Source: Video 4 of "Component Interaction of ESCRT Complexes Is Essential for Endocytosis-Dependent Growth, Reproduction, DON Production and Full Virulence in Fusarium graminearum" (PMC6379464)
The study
ESCRT complexes sort ubiquitinated membrane proteins for delivery to the vacuole. In this wheat pathogen, the authors test which ESCRT proteins bind each other, delete the genes one by one, and tag the proteins with GFP to see where they are in the cell.

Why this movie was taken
It is one of six movies, each of a different GFP-tagged ESCRT protein. Here it is FgVps25, a subunit of ESCRT-II, fused at its C-terminus to GFP, driven by its native promoter and expressed in the FgVPS25 deletion mutant. The frames appear to show one conidium (asexual spore) as a single overlay: GFP in green, the lipophilic endocytic dye FM4-64 (labels plasma membrane, septa, endosomes and vacuolar membranes, depending on time since staining) in red, and transmitted light in grey. Green and red together look yellow. Confocal microscopy; the printed clock runs from 0 to 114.8 s. The dye and spore are inferred from the paper's methods. Scale bar 10 µm.

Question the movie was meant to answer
Where in the cell is FgVps25-GFP, how does its position compare with the FM4-64 signal, and does it change over time?

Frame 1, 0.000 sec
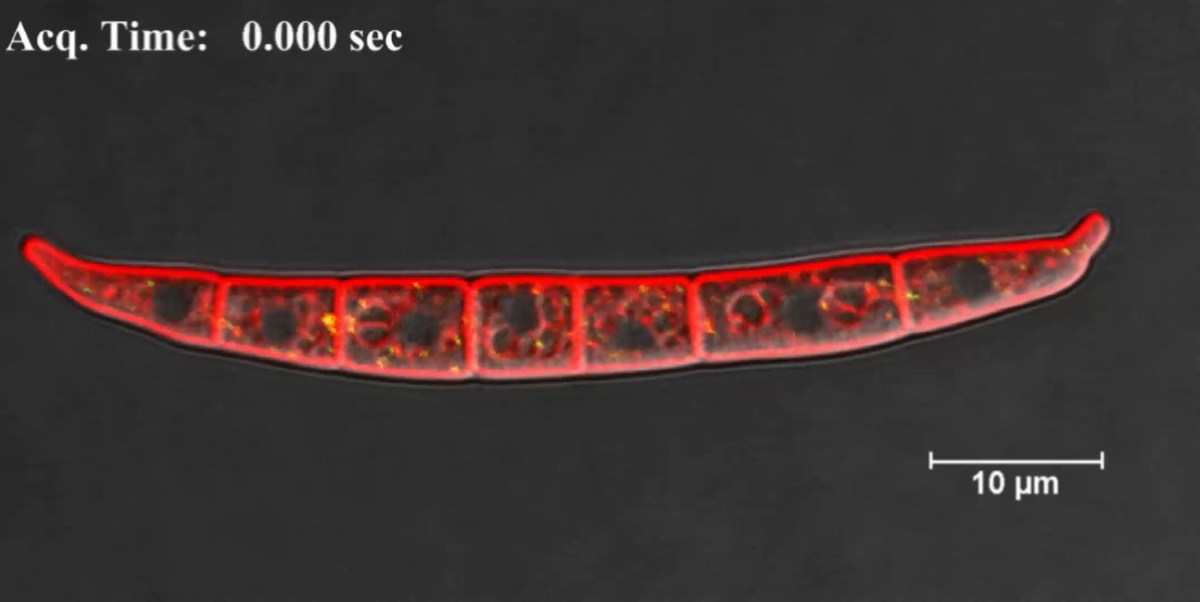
This conidium is a chain of seven compartments walled off by six septa, each sorting its own membrane traffic. Plasma membrane proteins marked with ubiquitin are internalised to endosomes. From work in yeast, ESCRT-0 and ESCRT-I gather this cargo, and ESCRT-II, a complex of one Vps22, one Vps36 and two Vps25 subunits, uses Vps25 to start ESCRT-III assembly, which buds the cargo into the endosome lumen. The resulting multivesicular endosome fuses with the vacuole, where the cargo is degraded. FgVps25-GFP, the only Vps25 copy in this strain, shows where that step is staged.

FM4-64 has already travelled the route: it still marks the plasma membrane and septa strongly, but also small cytoplasmic bodies and the rims of round vacuoles, two of them pressed together along a flat shared membrane. The larger dark areas without a dye rim, about one per compartment, are probably nuclei.

FgVps25 sits in small puncta in every compartment, many overlapping or touching FM4-64 bodies, often beside vacuoles or near the cortex and septa. It does not outline the plasma membrane or vacuoles. This fits recruitment to endosomes, though one frame cannot separate true residence from chance proximity; shared movement would.

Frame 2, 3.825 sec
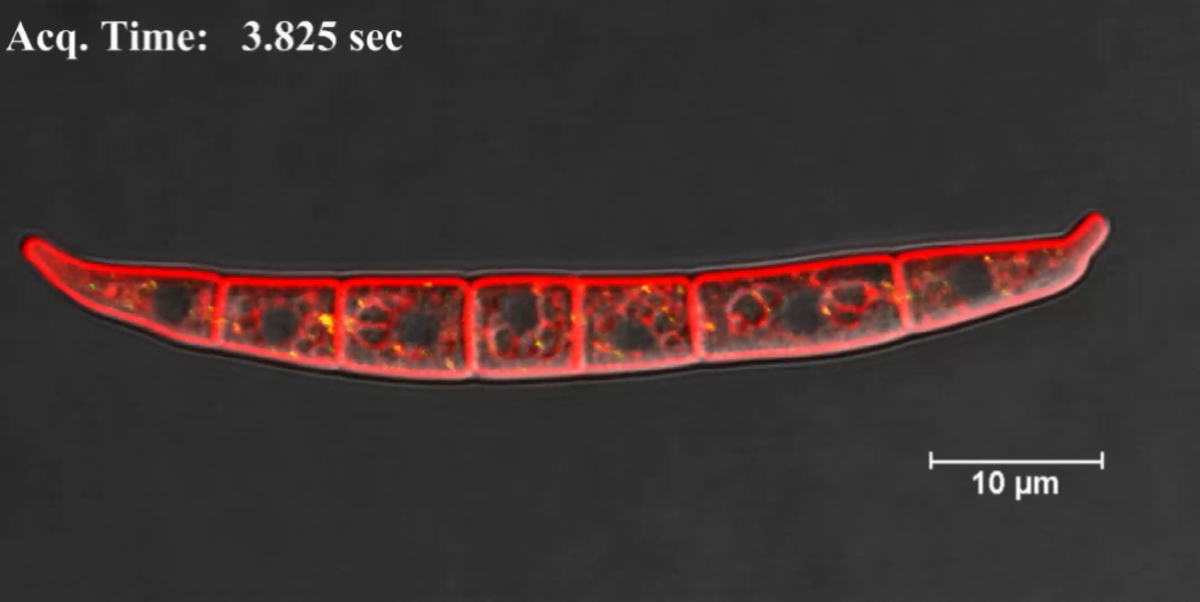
Many FgVps25-bearing bodies hold their places over these four seconds, which suggests that ESCRT-II sits partly on endosomes that are confined or tethered rather than travelling far. About four in ten puncta still have one within 0.3 µm, against about one in twenty expected by chance. The cluster beside the second septum, the punctum against the paired vacuoles in the sixth compartment and several bodies around the fifth compartment's probable nucleus all remain, still overlapping or touching FM4-64. That persistence modestly strengthens the case for endosomal residence over chance overlap, although stationary neighbours would look the same.

The rest change: a punctum in the first compartment and those along the lower left of the fifth strengthen, while some along the third compartment's lower cortex fade. Short moves, drift through the optical section or changing ESCRT-II recruitment could each explain this. In hyphae of other fungi, early endosomes run long distances along microtubules (PMC4148197), but no such run can be traced here.

The large vacuoles keep their arrangement, and FgVps25 still does not coat their rims.

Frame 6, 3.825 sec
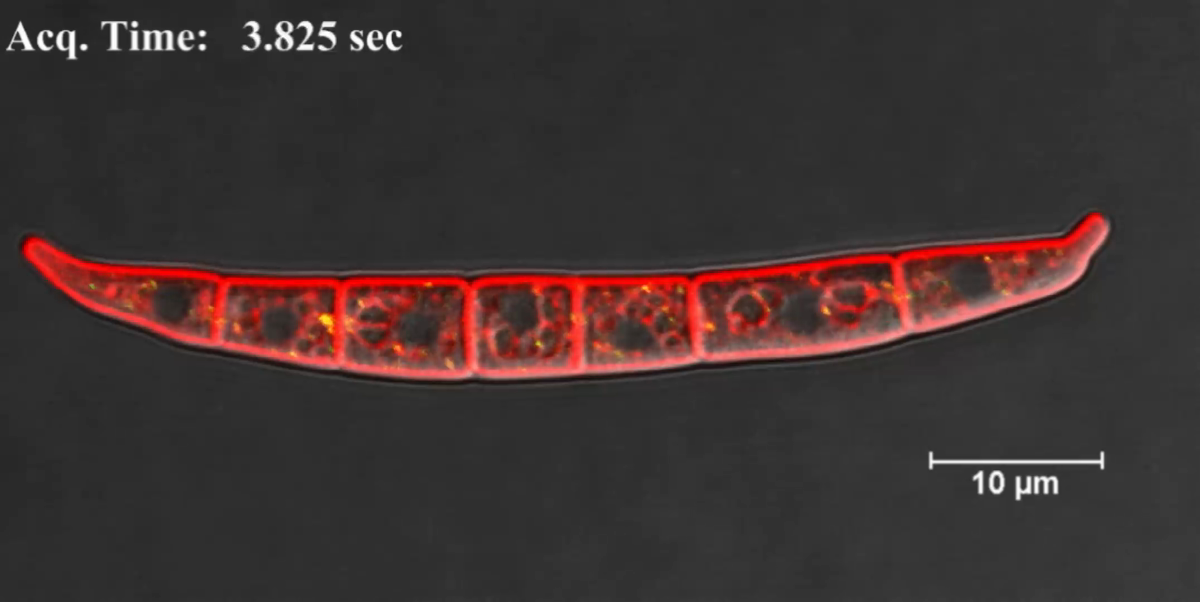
No biological time passes here: the clock stays at 3.825 s and the same acquisition is repeated, so the unchanged FgVps25 puncta add no evidence that the endosomes are tethered or that ESCRT-II stays bound to them.

The repeated moment does show that the overlap is uneven. The large FgVps25 cluster beside the second septum coincides strongly with FM4-64, whereas a small punctum toward the tip of the first compartment and another below that cluster carry FgVps25 with little dye. The dye-poor puncta could be endosomes FM4-64 has barely reached, or ESCRT-II assemblies off the dye-labelled membranes; a body that moved between the sequential scans of the two channels, if they were taken that way, would also look like this. Conversely, many FM4-64 bodies and the vacuole rims lack visible FgVps25, consistent with ESCRT-II occupying only part of the endocytic route.

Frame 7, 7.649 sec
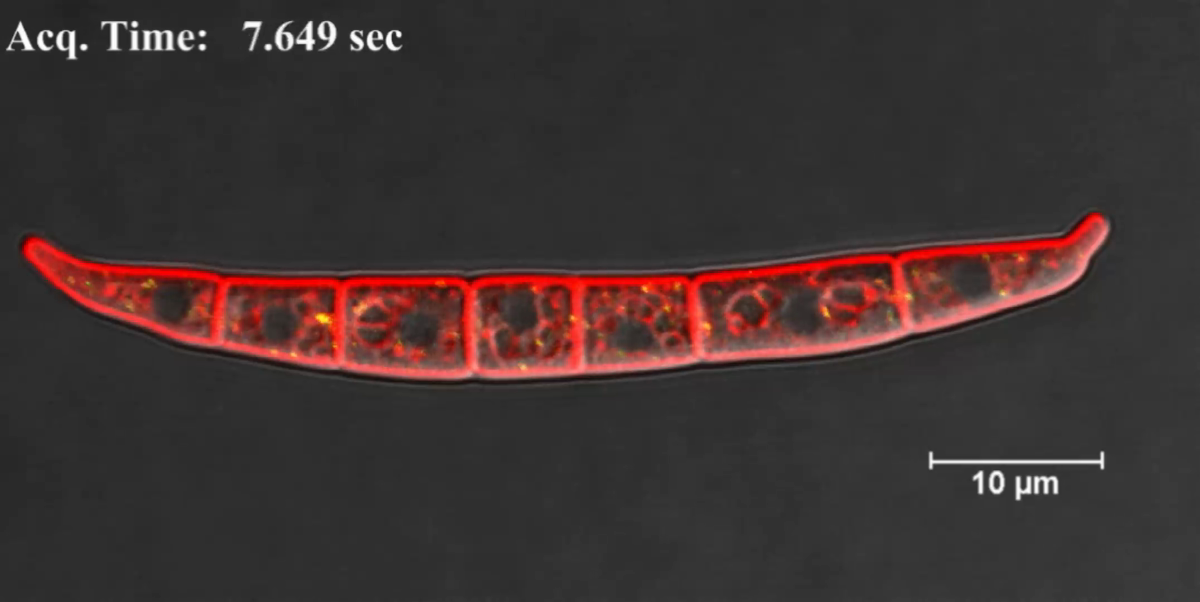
ESCRT-II-bearing bodies at just over half their sites keep their places for another four seconds, while the FgVps25 on or near others changes. The cluster beside the second septum, the punctum against the paired vacuoles and several bodies above the fifth compartment's probable nucleus persist with their dye overlap. In the sixth compartment, the body next to the fifth septum shifts by only a fraction of a micrometre, consistent with jostling in crowded cytoplasm or a loose tether.

FgVps25 becomes clear at the lower cortex of the fourth compartment, where there was almost none at the start; an endosome arriving or coming into focus would fit. It weakens between the sixth compartment's round vacuole and its small neighbour, although the dye-marked membrane remains. A dye-poor punctum appears near the sixth septum. ESCRT-II could be leaving one membrane and assembling at another, but small endosomes crossing the focal plane would look the same. The fifth compartment's lower-left puncta, which had brightened earlier, now dim, so that rise was not sustained recruitment. The large vacuoles show no fusion.

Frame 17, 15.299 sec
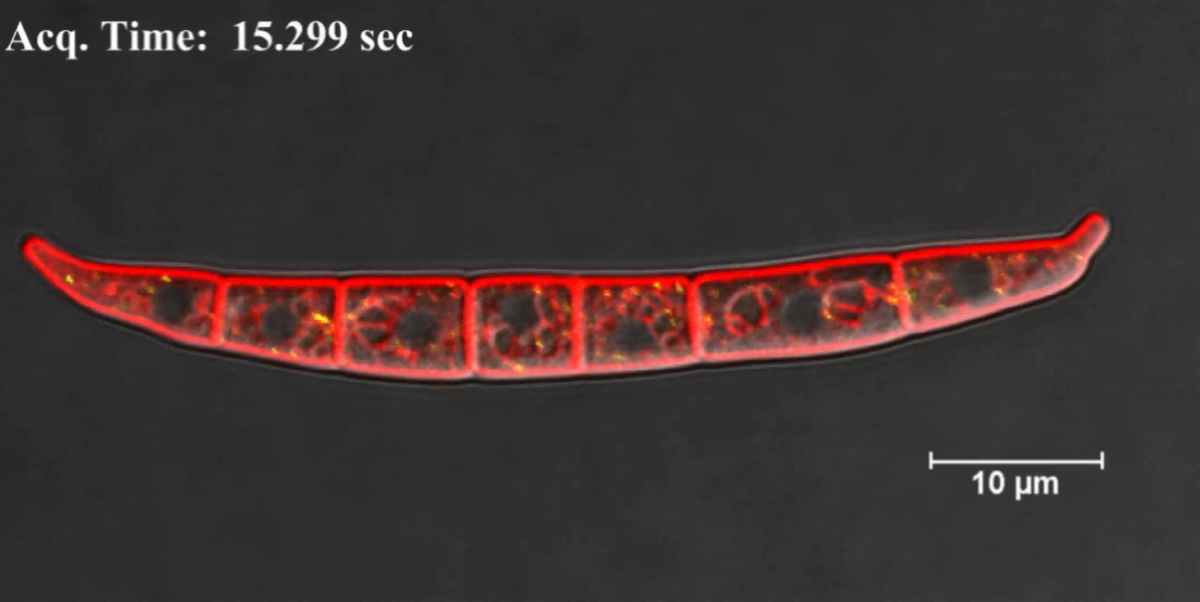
FgVps25-bearing bodies turn over or rearrange locally within seconds, while a few sites stay occupied. Midway through the interval, at 11.474 s, strong puncta flank the sixth septum. Both lie over dye, the one in the sixth compartment over more of it than the one in the seventh. By 15.299 s both have weakened or broken into smaller spots. Endosomes arriving and leaving would explain this, as would brief ESCRT-II assembly or passage through the focal plane; nothing shows a body crossing the septum.

In the first compartment, a punctum becomes prominent nearer the tip, while the group above the probable nucleus tightens into one bright punctum at the cortex with a weaker companion. With nearly four seconds between images, a fast run and unrelated bodies cannot be told apart. The fifth compartment's lower-left punctum brightens again, so its signal fluctuates rather than simply declining.

The cluster beside the second septum and the punctum on the sixth compartment's paired vacuoles persist with dye, further supporting lasting association there. FgVps25 still does not spread around vacuole rims.

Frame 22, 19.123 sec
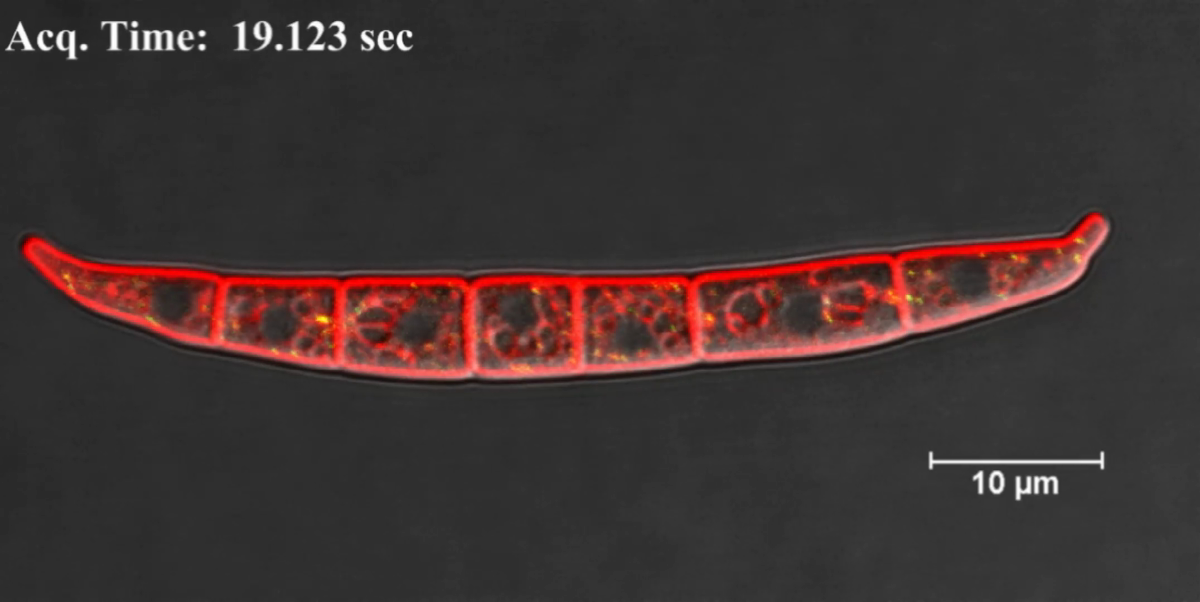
ESCRT-II's distribution shifts again within a single compartment while its long-lived sites hold. In the fourth compartment, the FgVps25 punctum nestled among the small vacuoles dims to about half its previous level, although dye-marked membranes remain around it. Meanwhile, the punctum at the lower cortex spreads into a short band along the plasma membrane. The band could be several small endosomes lined up or one body moving during the scan. The dimmed punctum could have released ESCRT-II or shifted out of the focal plane, and nothing links the two changes.

In the fifth compartment, the group near the fifth septum breaks into weaker spots and the lower-left signal extends along the cortex, again showing local fluctuation. The first compartment's punctum beside the probable nucleus is lost, while the one nearer the tip persists.

The cluster beside the second septum stays bright with dye, now almost 20 s from the start, making chance overlap there less likely. In Aspergillus, bright, nearly static bodies carrying ESCRT-III components are taken to be late endosomes (PMC2884189), and this cluster probably is too. The large vacuoles keep their arrangement, without FgVps25-coated rims.

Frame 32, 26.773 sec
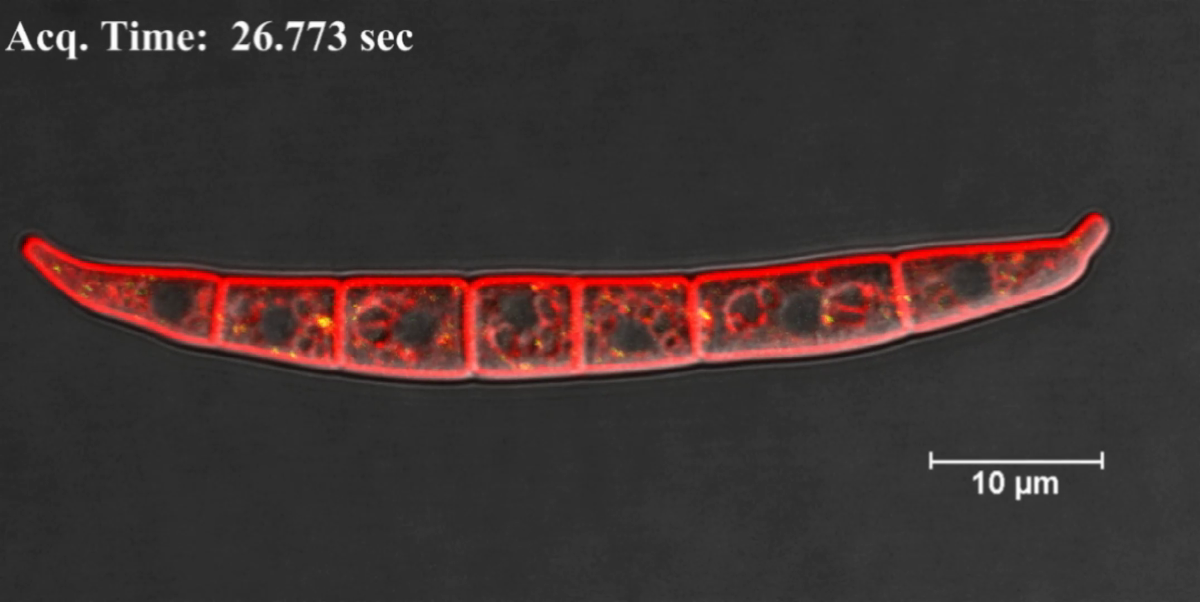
An endosome cluster beside the fifth septum, on the sixth compartment's side, gains FgVps25. It is modest at 22.948 s but is a brighter, elongated body by 26.773 s, about a third stronger at its peak. FM4-64 at the same spot was already near the top of the display range and rises little, so the movie cannot tell fresh ESCRT-II recruitment on resident membrane from ESCRT-II-bearing endosomes bunching or coming into focus there.

The opposite happens at the other end of that compartment, where the bodies flanking the sixth septum weaken. In the seventh compartment, a punctum strong near the upper cortex at 22.948 s is gone by 26.773 s. These changes do not show transfer between the sites. The fourth compartment's cortical band draws in to a single punctum at 22.948 s and is a short streak again by 26.773 s, so it behaves like small endosomes shuffling at one site rather than a fixed plasma membrane domain.

The cluster beside the second septum persists with dye. FgVps25 also stays at the edge of the sixth compartment's paired vacuoles, though its spots redistribute, which fits endosomes docked or jostling there; the vacuoles show no clear fusion.

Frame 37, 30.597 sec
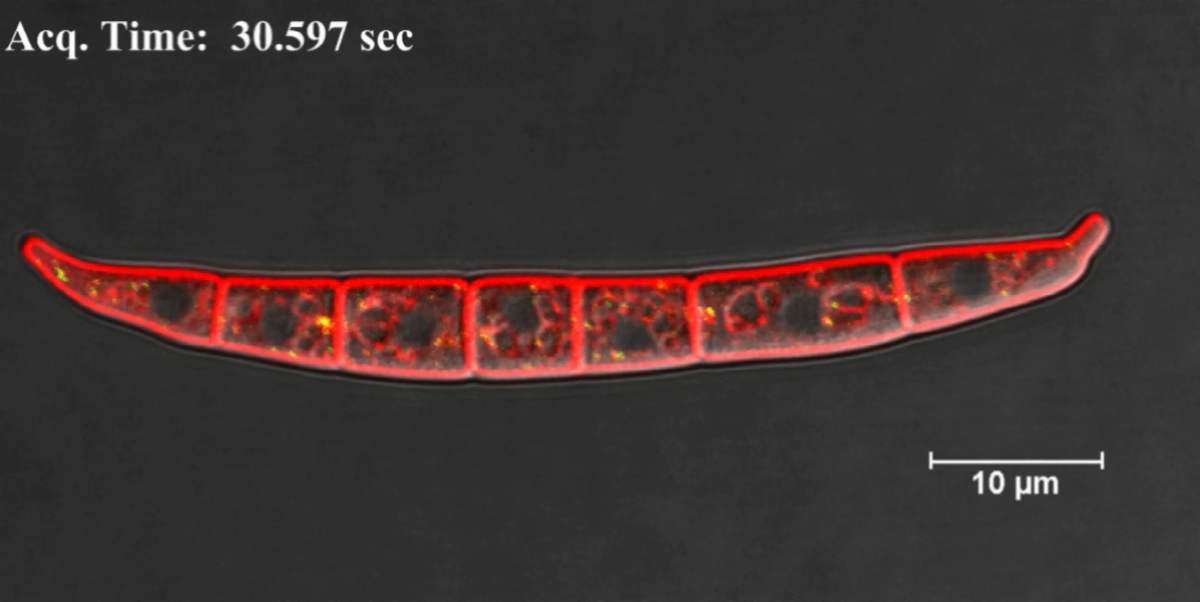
ESCRT-II-bearing membranes rearrange within the fourth compartment, away from the plasma membrane. FgVps25 along its lower cortex weakens without being lost by 30.597 s, while an FgVps25 cluster overlapping FM4-64 appears deeper in, between the third septum and the small vacuoles. Endosomes moving inward could cover that short distance in four seconds, but dimming at one site and separate arrival at the other fits equally well. FgVps25 is also present among the small vacuoles in both images, so its dip at 19.123 s was temporary.

In the first compartment, a punctum near the tip becomes one of the brightest in the spore. It lies over dye-labelled membrane, so it could be an endosome arriving or ESCRT-II assembling there. In the sixth, a second punctum strengthens where the membrane shared by the paired vacuoles meets their nucleus-facing edge. The junction between adjacent vacuoles is also a common resting place for ESCRT-III aggregates in Aspergillus (PMC2884189).

The cluster beside the second septum persists, and the body inside the fifth septum becomes more compact, still with dye.

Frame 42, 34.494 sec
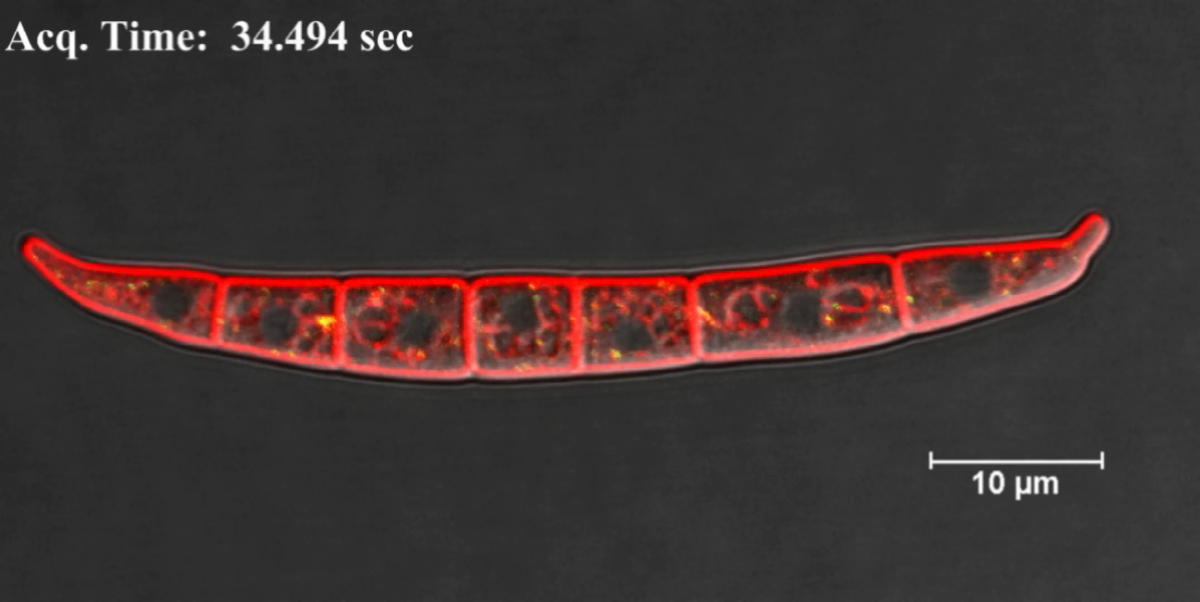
ESCRT-II-bearing membrane spreads a little along the fourth compartment's lower cortex as the FgVps25 cluster between the third septum and the small vacuoles weakens, partly reversing the previous interval's change. The cortical site has not emptied since it first filled at 7.649 s; it fluctuates, as a site holding several small endosomes would. Exchange with the deeper membrane over this short distance, independent arrivals and focal-plane crossings fit equally well. The punctum among the small vacuoles stays, and a dye-poor one appears beside the probable nucleus.

In the third compartment, FgVps25 weakens near the third septum and appears on a dye-marked cluster near the lower cortex that was already present. Here ESCRT-II could have assembled on existing membrane, although a small endosome joining the cluster would look the same.

The first compartment's bright punctum near the tip disappears while the dye beneath it hardly changes, so it was short-lived or mobile. By contrast, the dye-overlapping cluster beside the second septum and the fifth compartment's lower-left punctum persist, and the large vacuoles show no fusion.

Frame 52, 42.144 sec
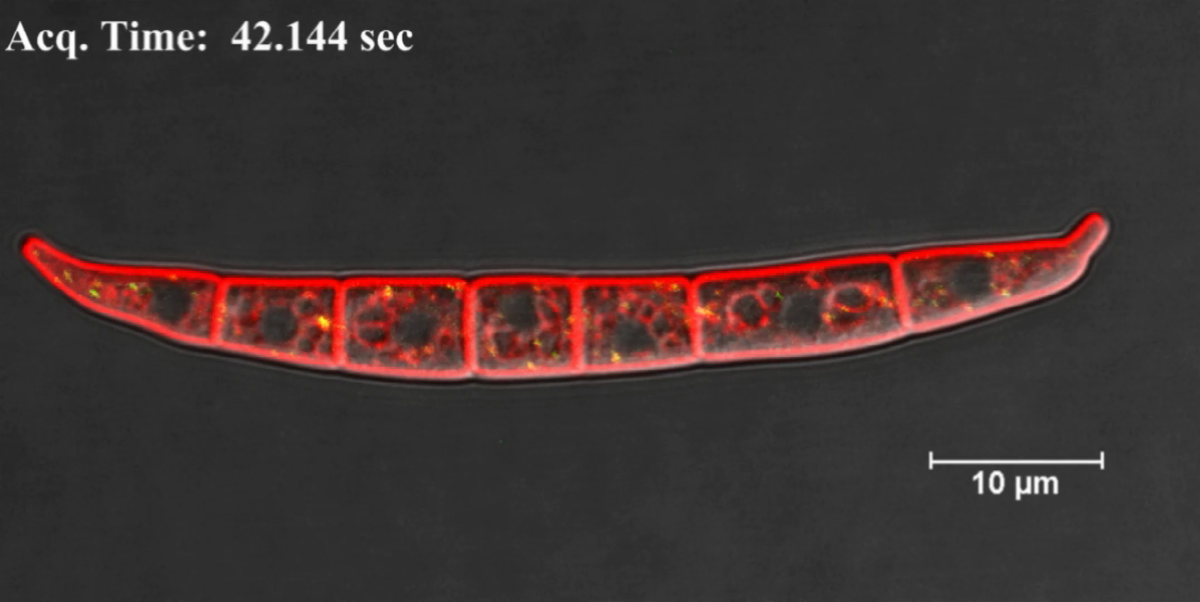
ESCRT-II's long-lived sites keep their dye overlap but change shape, so they behave more like groups of small endosomes than fixed single bodies. The cluster beside the second septum, broad at 34.494 s, is narrower and elongated by 38.319 s and hardly changes by 42.144 s, while its peak brightness holds; its members have probably drawn together or a few have left focus. The body inside the fifth septum looks more clumped at 38.319 s and elongated again afterwards. The fifth compartment's lower-left punctum also persists.

In the third compartment, FgVps25 becomes stronger on dye-marked membrane near the upper cortex, consistent with either assembly there or arrival of an ESCRT-II-bearing endosome. The fourth compartment's cortical site brightens, while dye-poor spots appear deeper among the small vacuoles; this argues against simple exchange between the two places.

Dye-poor puncta also appear elsewhere. In the sixth compartment one rests on the nucleus-facing side of the round vacuole's small neighbour in both images, so such spots are not always fast-moving bodies caught between channel scans. The large vacuoles show no fusion or FgVps25-coated rim.

